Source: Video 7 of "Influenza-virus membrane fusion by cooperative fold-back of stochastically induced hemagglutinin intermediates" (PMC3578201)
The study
The authors film individual influenza virus particles on a supported planar lipid bilayer in a flow cell, lower the pH, and compare particles carrying different hemagglutinin (HA) mutations to ask how HA acts in membrane fusion.

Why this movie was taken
It is one of a set comparing wild-type and mutant virions under the same conditions. The virions carry X31 HA with the mutation D112A in HA2 (a residue that contacts the fusion peptide in the pre-fusion HA) in an otherwise A/Udorn/72 background. There are no cells. Virions are labelled with the lipophilic dye R18 at a quenching concentration; its fluorescence rises when the dye is diluted into another membrane. Fluorescein on the bilayer reports the pH change by losing signal. Single greyscale panel, 512 by 512 pixels; the illuminated area is about 160 µm across. pH 5.5 buffer flows continuously, at 23°C. The movie covers 0 to 40 s from the pH drop in 41 frames (about 1 s apart); playback is 20× real speed. No scale bar.

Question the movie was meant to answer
After the pH drop, do the particles change in position or brightness, and if so when and how many?

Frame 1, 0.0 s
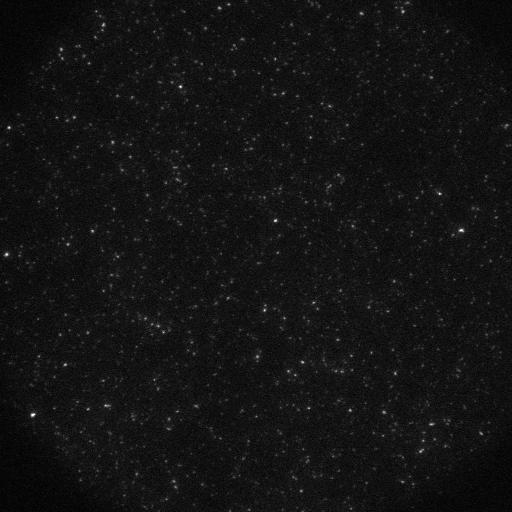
Influenza virions sit docked on the bilayer at the moment of acidification, and most appear not to have fused yet. Hundreds of small, separate dim points are scattered over the membrane, as expected for single particles whose R18 is crowded enough to self-quench. The few brighter ones are probably clumps or particles carrying more or less-quenched dye; one frame cannot exclude earlier lipid mixing. No spreading dye halos stand out.

From other work, virions hold on through HA1 heads binding sialic acid receptors, while HA2 keeps its hydrophobic fusion peptide tucked in a pocket near the base of the trimer. Protonation loosens this metastable structure; the peptide escapes and inserts into the target membrane. Several neighbouring trimers must then fold back together to pull the membranes into hemifusion, where the outer leaflets merge. R18 would escape into the bilayer at that step, giving a flash and then a spreading loss of signal, but it does not report pore opening.

Asp112 helps hold the peptide in its pocket. Removing that contact with D112A should ease peptide release, so the experiment asks whether hemifusion comes sooner than in wild type. Whether the particles are immobile, and how they respond, needs later frames.

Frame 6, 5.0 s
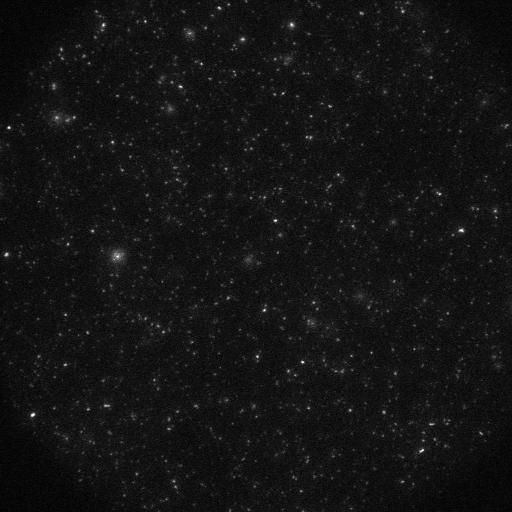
The first virions are now mixing their outer lipids with the bilayer, after a short lag. For about 2 s the docked particles barely change; around 3 s a first faint, diffuse burst appears, by 4 s about ten sites flare, and by 5 s roughly 30 have clearly brightened or gained halos, with as many weaker ones. R18 is escaping quenching as it flows out of the viral envelope, so each haloed flare marks hemifusion. One flare near the edge goes from compact to a broader halo within a second, as expected for dye diffusing in the target membrane.

The virions are immobile from the first frame: about 97% of the bright points stay in place each second. Wild-type X31 virions in the companion movie instead slide along the flow after acidification, and take about 20 s to stop. Other work also describes these virions as mobile at the pH drop, with arrest as a separate step before hemifusion (PMC4755761). HA1 receptor binding alone therefore probably does not hold them; fusion peptides already inserted into the bilayer could, although longer attachment before the movie is another explanation.

The lag fits several trimers having to act together. The bilayer's fluorescein background hardly falls after 0 s, so slow acidification probably adds little.

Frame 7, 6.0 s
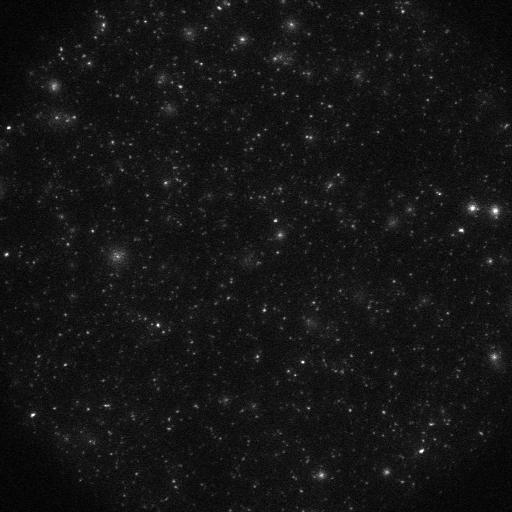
Hemifusion is accelerating: about 30 more virions clearly brighten or gain halos within this one second, as many as in all the seconds before. Two neighbours near the edge of the illuminated area go from small points to intense haloed spots. They sit about 7 µm apart, far beyond the reach of shared HA trimers, so their near-simultaneous firing is probably chance.

Earlier sites show the next phase. Several compact flares have become dimmer, wider patches, and one has almost faded into the background, as R18 thins out by diffusing through the bilayer. Halos a few micrometres wide after about a second fit typical lipid mobility, and the fading argues against particles simply brightening in place. Bleaching could contribute, but would not widen the signal.

Most virions still hold position and stay dim. Under the same acid, they probably differ in when enough adjacent trimers have released their fusion peptides and can fold back together.

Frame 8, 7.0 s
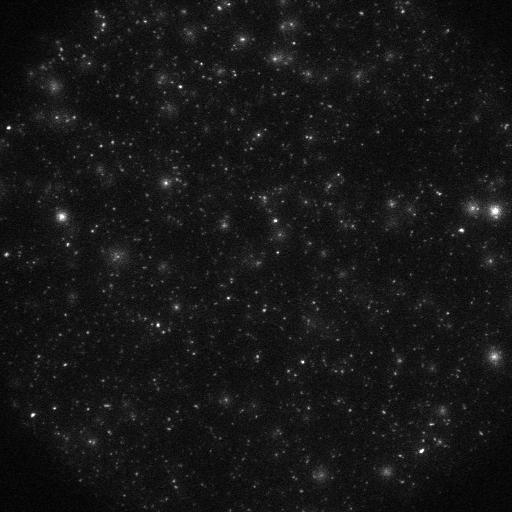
More virions reach hemifusion while those that fired a second ago are already emptying their dye into the bilayer. On one side of the field, a faint point turns into one of the brightest haloed spots within this second. Another compact particle gains a halo, and some 40 other sites that were dim or blank brighten, mostly weakly, so the asynchronous firing is still speeding up.

The neighbouring pair that flared together now diverge: one has become a broad, dimmer patch while the other stays intense. Each particle seems to release R18 at its own rate, probably because dye load, firing time within the second or the width of the lipid connection differs.

The large early halo has faded but still has a small point near its centre. That could be dye kept in the viral inner leaflet, as expected if only outer leaflets have merged, or an unfused neighbour. Most virions remain dim and in place.

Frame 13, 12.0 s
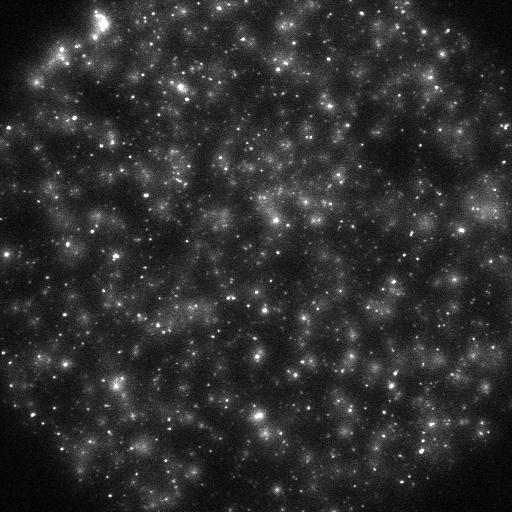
Hemifusion has spread from scattered virions to much of the population, and the bilayer is filling with R18. New flares and halos appear at many separate sites each second, and from 10 to 12 s they overlap into a patchy haze, making single events harder to count. Fluorescein cannot explain this rise, since acid dims it.

The neighbouring pair near the edge now share one broad patch more than 10 µm across, and the other intense early spots have thinned out, so released lipid keeps diffusing. One peripheral cluster instead brightens steadily, probably because several crowded virions release dye together or a bilayer defect traps it.

Many points stay in place, and many sharpen without a clear halo, perhaps virions beginning to dequench or leaking slowly. The point inside the large early halo brightened around 9 s, after that halo faded, so it is more likely a separate virion than dye left in the inner leaflet, as I suggested earlier.

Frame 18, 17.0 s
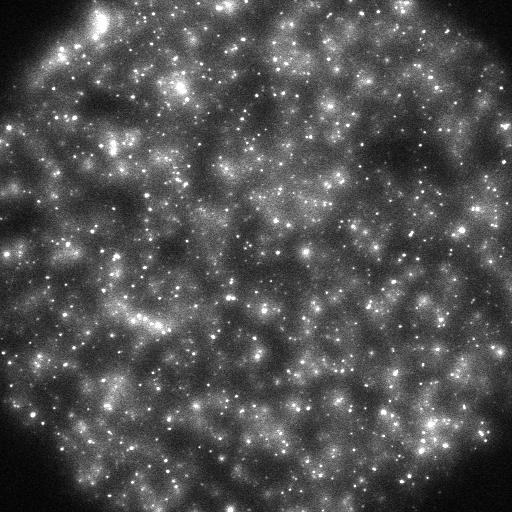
Hemifusion continues without a plateau, and released R18 has become a nearly continuous pool in the bilayer. The haze between virions rises each second, so dye release still outpaces bleaching and outflow. That haze now tracks cumulative release better than counted flares, because it hides weak ones. Single events still stand out: one virion flares at 13 s, is a dimmer patch at 14 s and has largely merged with the background by 16 s.

In one row about 10 µm long, several virions brighten from 14 s onward and stay bright in place. Staggered firing of crowded particles would explain this, though a bilayer defect could also slow dye escape.

Dark areas up to about 20 µm wide persist where few virions have fired, probably because lipid diffusion needs longer to fill them.

Many sharp points keep their positions and brighten without obvious halos. They may be dequenching through slow dye leakage; their brightness alone cannot establish hemifusion.

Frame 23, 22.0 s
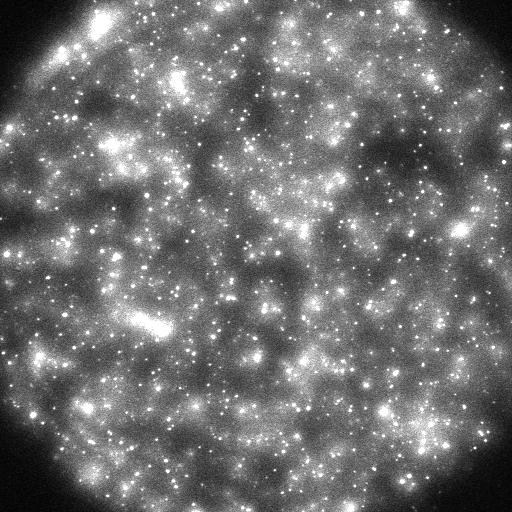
Hemifusion continues past 20 s, with late-firing virions adding R18 to the bilayer while earlier ones empty. One particle toward the right edge, brightening since about 16 s, becomes intense and spreads a broad halo by 21 s; another, lower on that side, flares at 21 to 22 s. On the lower left, two neighbours flare together at 21 s and merge into one of the strongest new spots by 22 s. A virion near the centre that was bright at 17 s fades over about 3 s without leaving a clear point, so most of its visible dye has left; any remainder in the inner leaflet would be lost under the haze.

The haze still rises, showing no plateau in net release. The row of virions has merged into one saturated bar. Its persistence beyond the usual few-second fade suggests repeated firing, or dye held by a membrane defect.

The core of the largest dark area fills slowly, holding little more than a third of the typical haze signal. Some sharp points there have brightened strongly in place, about tenfold in one case, without halos. They are therefore unlikely to be simply inactive: restricted dye escape, or dequenching without fusion, could explain them, while other points there remain dim.

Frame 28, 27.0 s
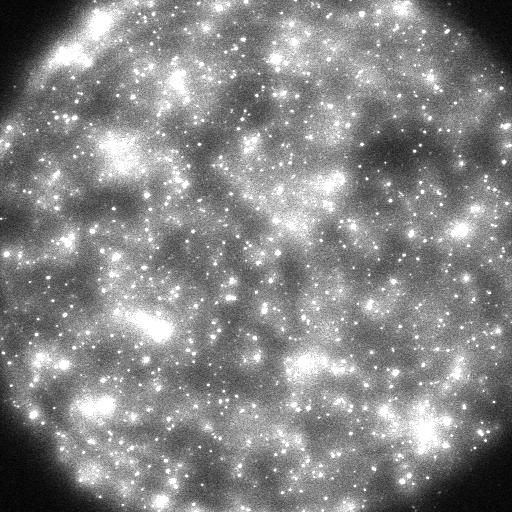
Late hemifusion continues, and much of the new R18 now appears to come from groups of virions. Below the centre, one group brightens from 23 s and becomes a patch more than 10 µm across by 25 s. A crowded group toward the lower right builds from 24 s, and a virion beside an already bright one on the lower left lights up at about 24 to 25 s, so the two merge. Such stepwise growth fits neighbours firing at different times, as expected if each virion assembles its own set of cooperating trimers; local crowding or slow membrane drainage would also build patches.

Isolated virions still fire too: one toward the right edge gains a small halo only in the last second. Of the flares noted at 22 s, the one lower on the right fades into the haze, while the one toward the right edge stays intense, so its dye leaves slowly or is replenished by neighbours.

At the lower margin of the largest dark area, a virion that had been a sharp, halo-free point for many seconds bursts at 23 s, spreads a halo by 24 s and leaves only a faint point by 26 s. A brightened point can therefore still go on to release its dye, and the membrane there accepts it. The darker core stays dim but keeps filling slowly, and the haze elsewhere still rises, so release has not reached a plateau.

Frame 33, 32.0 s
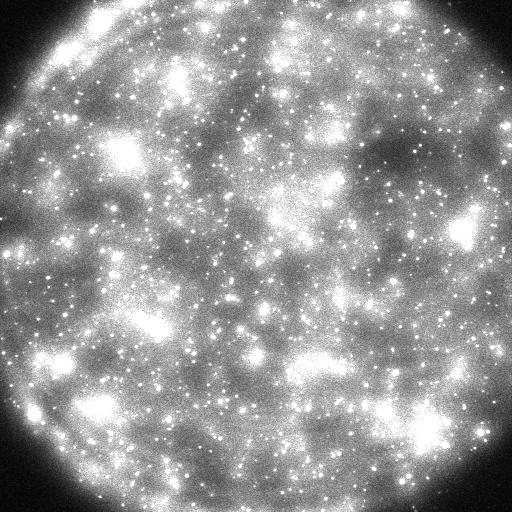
Hemifusion continues past 30 s, now as scattered late events on a bilayer already loaded with R18. Below the centre, one virion runs through the full sequence: a point brightens at 28 s, gains a halo by 29 s, then spreads and is nearly lost in the haze by 31 to 32 s. A larger spot nearby flares by 29 s but stays intense, so its R18 may leave through a narrower connection or be topped up by neighbours.

Crowded groups keep building. The bright pair toward the right edge merges into one saturated patch, and the elongated patch below the centre fills in, probably through staggered firing.

In the smaller dark strip on the left, one virion gains a halo between 31 and 32 s. That membrane can accept dye, so darkness alone need not mean poor connection. The core of the largest dark area fills only slowly, at about 40% of the typical haze signal, and its points stay in place, leaving its cause open.

The haze still rises, though more slowly than at its fastest, with no plateau.

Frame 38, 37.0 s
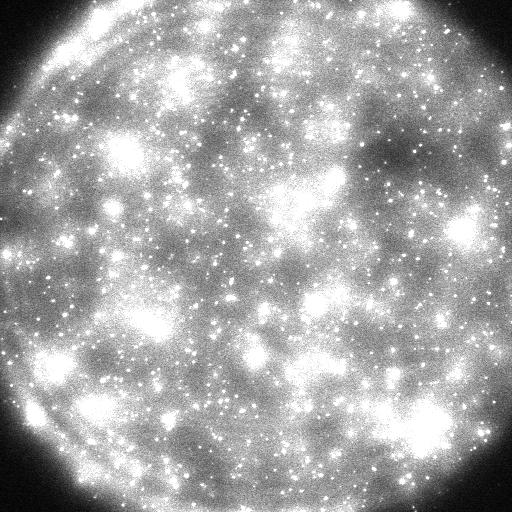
Hemifusion continues past 35 s, so some D112A virions fire tens of seconds after the first ones, despite sharing the same acid. Just below the centre, one virion brightens from 34 s, is compact and bright by 35 s, and by 36 to 37 s feeds an intense patch several micrometres wide. Lower on the left, another gains its halo only at about 36 to 37 s. Probably these late virions took longer to assemble enough adjacent active trimers, though weaker docking or fewer functional HAs could also delay them.

In the left dark strip, the virion that began firing at 32 s grows into a spot about 6 µm wide, and the dark membrane around it fills in. That strip was therefore probably intact bilayer awaiting dye. The core of the largest dark area also gains signal, but stays near 40% of the typical haze, so its cause remains open.

The elongated patch below the centre has stopped building: its partly saturated signal holds nearly level while the surrounding haze catches up, so release there has probably slowed to about the rate of dye spread and bleaching. The central group still builds. The haze as a whole rises by about a tenth in 5 s, roughly half its fastest pace, so net release continues.

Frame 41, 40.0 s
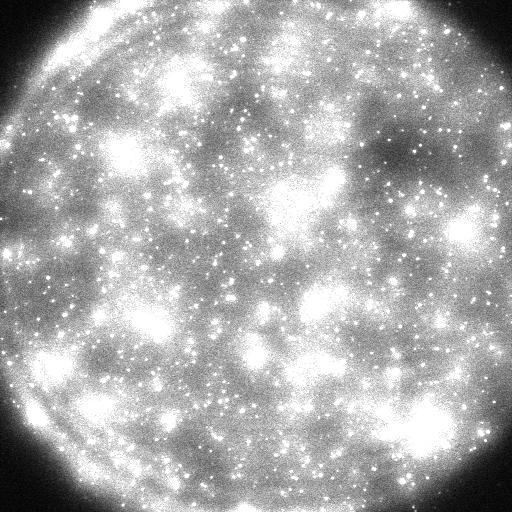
Hemifusion is still under way when the movie ends, so 40 s does not capture the whole D112A population. Left of the elongated left-hand patch, a virion flares at 38 s, gains a halo by 39 s and spreads by 40 s. Near the centre, another becomes clearly haloed only in the last second. A late flare also grows just beyond the margin of the largest dark area. Points in that area's core stay fixed without clear halos, while its haze creeps up.

Older sites are emptying: on the left, a haloed spot about 6 µm wide at 37 s thins to faint residual points by 40 s as R18 spreads into the bilayer. The patch below the centre instead expands, probably fed by several neighbours.

The haze still climbs, at a bit under half its fastest pace, so dye release continues to exceed loss; by now a tenth of the membrane is saturated, which hides part of the gain. Overall, virions hold position and fire asynchronously from about 3 s, as expected if each assembles its own group of active trimers. Overlap prevents a reliable total count, and the remaining sharp points could be unfired, slowly leaking or dequenched in place.

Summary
The D112A virions are held in place on the bilayer from the first frame, probably by HA2 fusion peptides already inserted in it as well as by HA1 and sialic acid receptors. Acid frees the peptides, and, from other work, several neighbouring trimers must fold back together to merge the outer leaflets (PMC4755761). R18 then escapes self-quenching and spreads into the bilayer, so each flash with a halo reports hemifusion, but not pore opening.

At 0 s hundreds of virions are dim and separate. The first bursts appear around 3 s, about 30 sites have clearly brightened or gained halos by 5 s, and about 30 more join by 6 s. Early halos widen and fade by 7 s. From 10 to 12 s released dye merges into a haze, nearly continuous by 17 s. The haze rises fastest from about 12 to 22 s, then slows to a bit under half that pace by 40 s without a plateau. Late virions still fire up to 40 s, often beside earlier ones, building saturated patches. This staggered firing fits each virion assembling its own active trimers by chance.

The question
Position: clearly, no. About 97% of bright points stay in place each second at the start, and most can still be found at 40 s; dye, not particles, moves outward. Wild-type X31 virions, filmed the same way, slide along the flow after acidification and come to rest over about 20 s. That mobile phase is missing here, and also in the companion movie of D112A in Udorn HA. Arrest therefore precedes the first frame, probably because D112A peptides release and insert very early, though a difference in attachment before filming is not excluded. Brightness: clearly, virions flare and then lose dye to the bilayer; the frames from 3 to 7 s show this best. Timing: firing starts around 3 s, has brightened roughly half of the detected points by about 12 s and continues to 40 s. The haze reaches a given level about 4 to 5 times sooner than in wild type (9 to 12 s against 36 to 60 s), with similar numbers of starting particles, which supports faster hemifusion in D112A. This compares one field of each and assumes similar dye loading and exposure. Number: early counts are usable, about 30 clear sites by 5 s, 60 by 6 s and 100 by 7 s, although they mix haloed flares with points that brighten in place; after 10 to 12 s overlap and saturation prevent a total.

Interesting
1. Many virions become sharper and brighter in place without a clear halo (from about 8 s onward), some about tenfold. They may leak dye slowly, have a restricted hemifusion connection, or dequench without fusing. At least one such point later bursts with a halo (23 s), so brightening in place can precede release. Confidence is high for the observation, low for the cause. Test: track single particles with lower dye load and a content dye, plus a fusion-blocked control.

2. Crowded virions build patches that outlast the usual fade (about 14 to 40 s). Staggered independent firing is likely, but neighbours might influence each other, or a membrane defect may trap dye. Confidence is moderate that several virions contribute. Test: compare firing times of neighbours with shuffled pairs at several densities, and photobleach the patches.

3. One area roughly 25 µm wide fills slowly, its core holding near 40% of the typical haze signal from about 22 to 40 s, although a virion at its margin fires normally at 23 s and a left-hand dark strip fills after local firing. It may have few firing virions, or membrane that drains or receives dye poorly. Confidence in the cause is low. Test: photobleach recovery with a separate bilayer lipid dye.

